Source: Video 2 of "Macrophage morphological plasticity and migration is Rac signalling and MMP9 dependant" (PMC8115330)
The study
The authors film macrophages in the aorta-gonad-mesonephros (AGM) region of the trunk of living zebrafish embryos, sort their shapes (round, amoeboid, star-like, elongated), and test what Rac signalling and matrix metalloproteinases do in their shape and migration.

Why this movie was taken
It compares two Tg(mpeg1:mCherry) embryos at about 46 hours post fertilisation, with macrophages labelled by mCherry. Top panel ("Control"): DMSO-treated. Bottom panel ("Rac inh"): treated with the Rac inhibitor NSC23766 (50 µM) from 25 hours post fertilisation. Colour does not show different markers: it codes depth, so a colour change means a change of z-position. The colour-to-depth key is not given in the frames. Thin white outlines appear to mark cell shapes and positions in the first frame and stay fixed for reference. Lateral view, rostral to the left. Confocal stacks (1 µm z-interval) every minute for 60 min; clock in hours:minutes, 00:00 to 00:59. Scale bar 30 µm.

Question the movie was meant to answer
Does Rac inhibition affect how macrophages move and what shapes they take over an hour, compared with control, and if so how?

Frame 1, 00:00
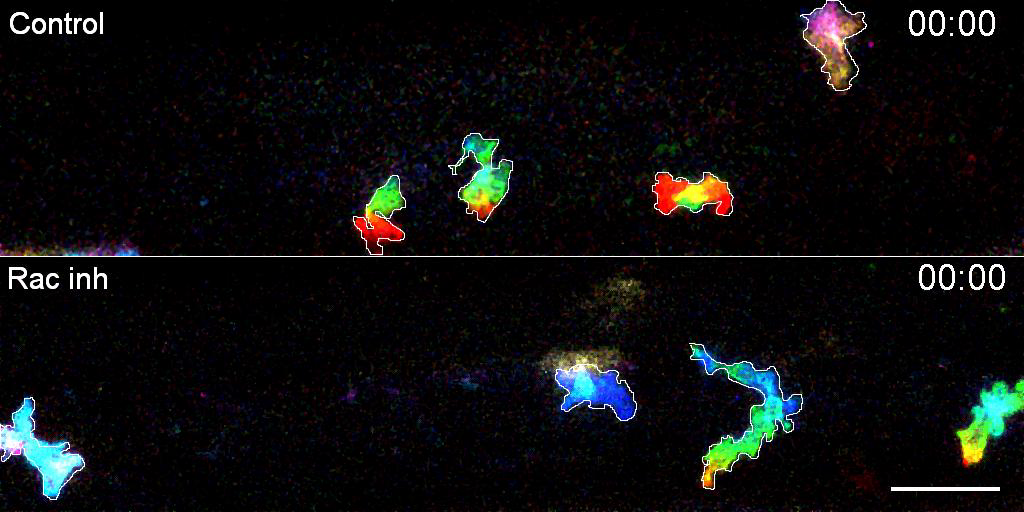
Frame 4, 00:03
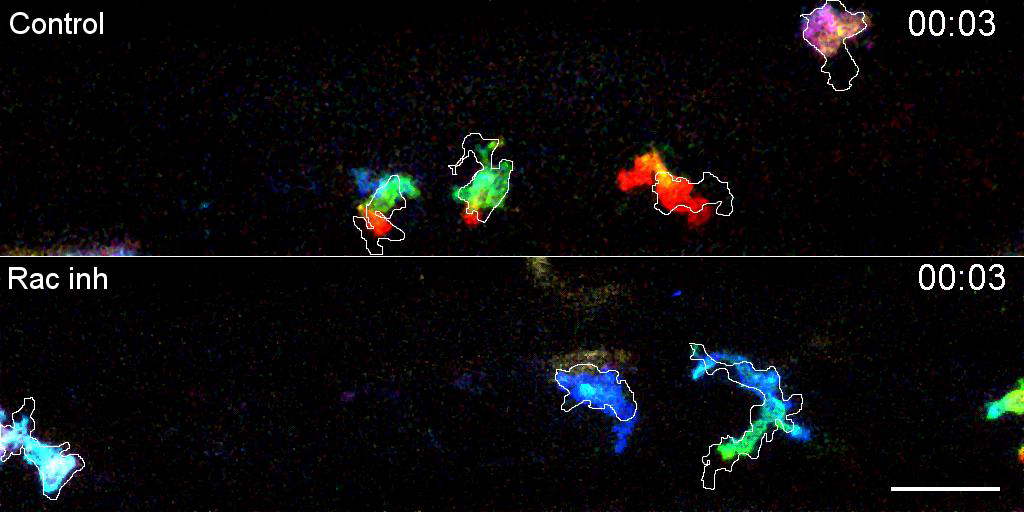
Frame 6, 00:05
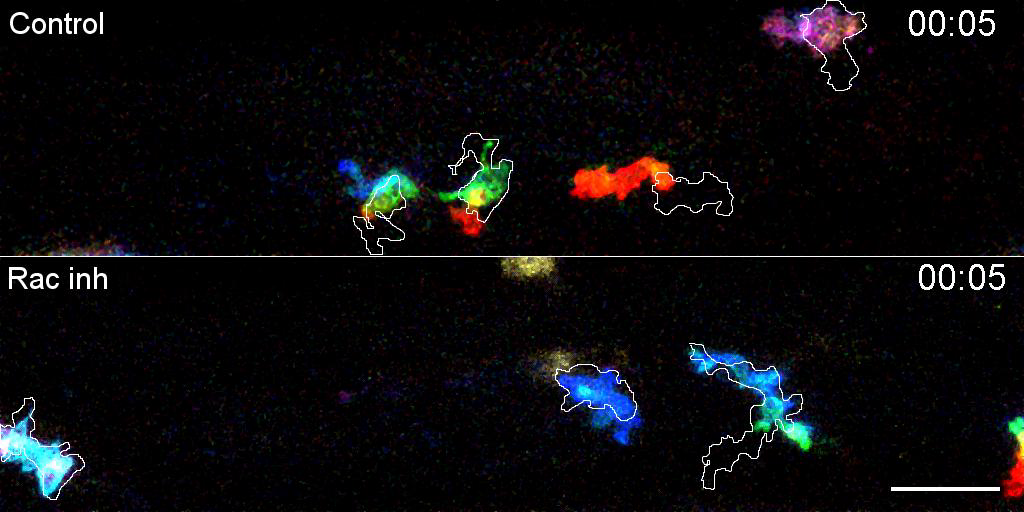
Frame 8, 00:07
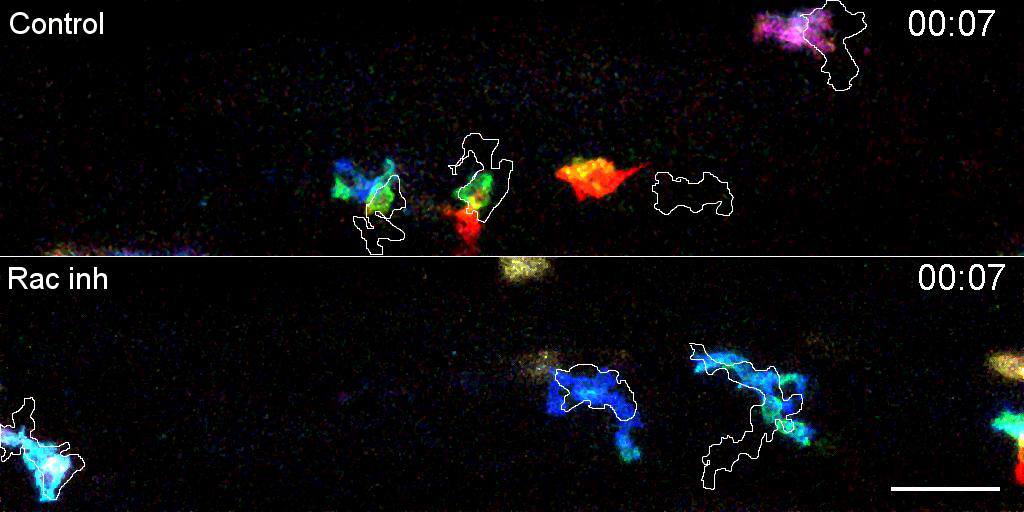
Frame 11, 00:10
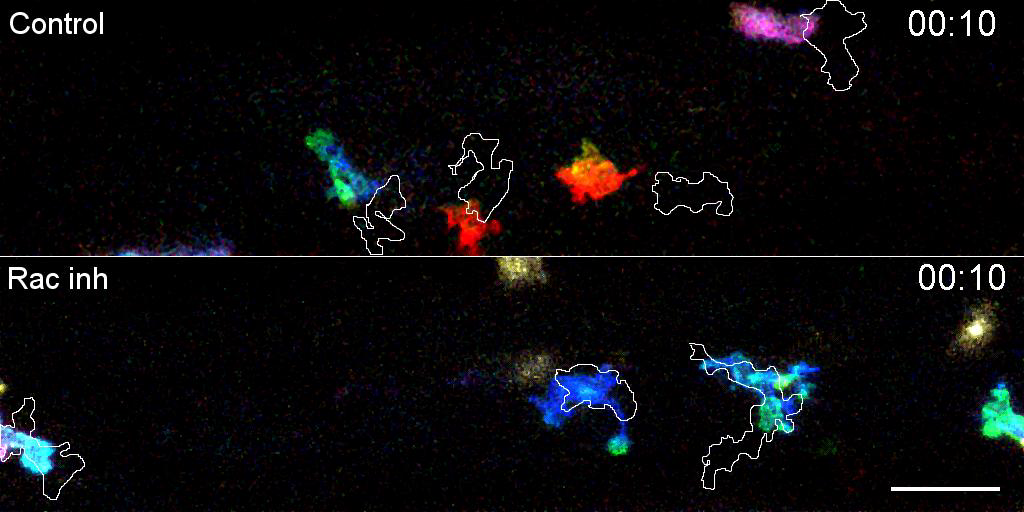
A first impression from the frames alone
Macrophages in both embryos return to the territory they started in. Seen: the most rostral control cell leaves its outline by about 00:10 and is back beside it at 00:59. The former leader leaves by 00:05, re-enters its outline at 00:32 and leaves again; a dim cell at the same depth occupies that outline from about 00:54. The most rostral treated cell is almost out of view by 00:14 and reoccupies its outline around 00:35-00:42. Inference: reversals may reflect a home range set by tissue gaps, a tether or a local cue, rather than poor persistence. If so, an hour of net displacement is a poor readout of Rac inhibition. The dim cell may not be the leader.

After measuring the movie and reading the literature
One macrophage retraces its path to its start
In one untreated zebrafish embryo a single macrophage moved about 48 micrometres away and came back along nearly the same narrow band to beside where it began, but the other "returns" in this movie are a brief crossing, a cell of unknown identity and a cell that left the picture, so a shared home range is not shown.

Macrophages near the embryonic aorta roam through a tight space between vessels. The first reader saw several come back to where they started, in a control and in a Rac-inhibited embryo, and proposed a home range. The movie cannot test that: walls are unlabelled, two of the four claimed occupants lose their identity, and there is one embryo per condition.

One return is real. Of four outlined control cells, the most rostral moved 48 µm towards the head in about 40 minutes, turned, and ended 6.6 µm from its start after 118 µm. It was still moving, beside rather than inside its outline. A second control cell, the former leader, crossed its start at about 00:34 and left again. The other two did not come back. The dim cell at the end entered from the ventral edge after frames with nothing there. The rostral treated cell is cut by the image border and nearly absent for some minutes, with two pieces around the gap. The two other treated cells only wander near their starts.

The rostral cell's return runs 1.6 µm from its outward path, closer than rotated or reshuffled legs. That looked like retracing, so I tested the alternative. Keeping its forward motion and drawing its sideways position at random within the strip it had used gives the same closeness (p = 0.74). A narrow strip therefore accounts for the route without memory. Three other tracked cells with a return leg did not retrace. That vessels form the strip is inferred, though depth shifts with dorso-ventral place in a neighbouring cell too.

What the strip does not explain is the turning point and the closeness to the start. In walks pooled from control steps, coming that near after going that far is uncommon (1.1% of far-going walks), while a proportional return as good occurs in 6.7%. The leader's pass is rare in its own walks (p 0.006). Both cells were picked by eye, so I read this as a hint only.

Videos 1 and 3 show no clear repeat. The source paper reports non-directional movement and plots control tracks that end near their origin; its Rac result uses speed and path length. Cultured epithelial cells are known to return over their own footprints (PMC8257581), by a mechanism untested here.

A useful test: photoconvert single cells with labelled vessels, film several hours in a wider field, and ask whether other macrophages use and reverse in the same strip.

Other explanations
Free persistent walk without any structure (12%): for, the rostral cell's return ratio has p 0.10-0.12 in walks from its own steps and 0.067 in pooled walks; against, retrace beats rotated or shuffled return legs (p 0.004-0.014) and far-out-then-back is 1.1%.
Path memory, following its own track or matrix tunnel (7%): for, the 1.6 µm retrace in one cell; against, the strip null gives the same closeness (p 0.74), and 3 of 4 testable cells do not retrace (p 0.37-0.50 against rotations up to 30 degrees).
Home range, tether or local cue (6%): for, the leader's close pass (p 0.006 in its own walks, uncorrected for 5 cells), the rostral cell's 1.1%, the treated outline refilled in similar shape; against, the non-returners, the leader leaving, unknown identities.
Drift, z-shift or other artefact as the cause of the rostral return (5%): against, stable spot and opposite hues at one time.
Separate question, different cells in the same gap: about 50% for the late dim cell and about 50% for the treated cell (blank frames, edge and two pieces); long shape and colour match speak for the same treated cell.

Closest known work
PMC8115330 (source, opened): same movie; non-directional AGM macrophages with low directionality. Left as new: one described out-and-back track with a strip test.
PMC8257581 (nearest mechanism paper, opened in passages): cells on patterned lines and surfaces go back and forth over visited ground and are drawn to their own footprints; same form of track, but cultured (MDCK epithelial) cells with conditioned-substrate tests, not macrophages in tissue.
PMC5695906 (opened in passages): fly embryonic macrophages lay laminin tracks that support migration; a possible way to leave a path, no return reported in the passages read.
PMC12264731 (opened in passages): confinement makes cultured macrophages persist outward; confinement steers, but with the opposite sign.
PMC4521583 and PMC5848073 (abstracts only): patrolling monocytes in lung, macrophages patrolling axons in zebrafish; related, no home-range test seen.

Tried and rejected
Retracing as evidence of path memory: rejected after the strip null (p 0.74) and after the same test failed in the leader (8.7 µm, p 0.50), mid treated (5.7 µm, p 0.37) and right treated cell (4.5 µm, p 0.50); the top-right control cell had no return leg.
Shifted-mask test: the rostral control outline is re-covered no better than other sites (53% of shifts do as well), the leader's 20%, cell 2 and top-right 18% with passing cells included; treated outlines 0.01-0.05, but those cells barely left or are edge-cut and the null includes empty tissue.
Own-step walks: only the leader is rare (p 0.006); rostral control 0.10-0.12, mid treated 0.13-0.21, right treated 0.36-0.39, top-right control 1.0. The column "excursion as large and back" in a check was set aside as a rough post hoc test; it gave at most 0.002 for the rostral cell and at most 0.001 for the leader, which goes against plain wandering.
Mid treated track is used only to frame 52, when a fast bright cell passes. Searches in checks found no report of AGM macrophage return.

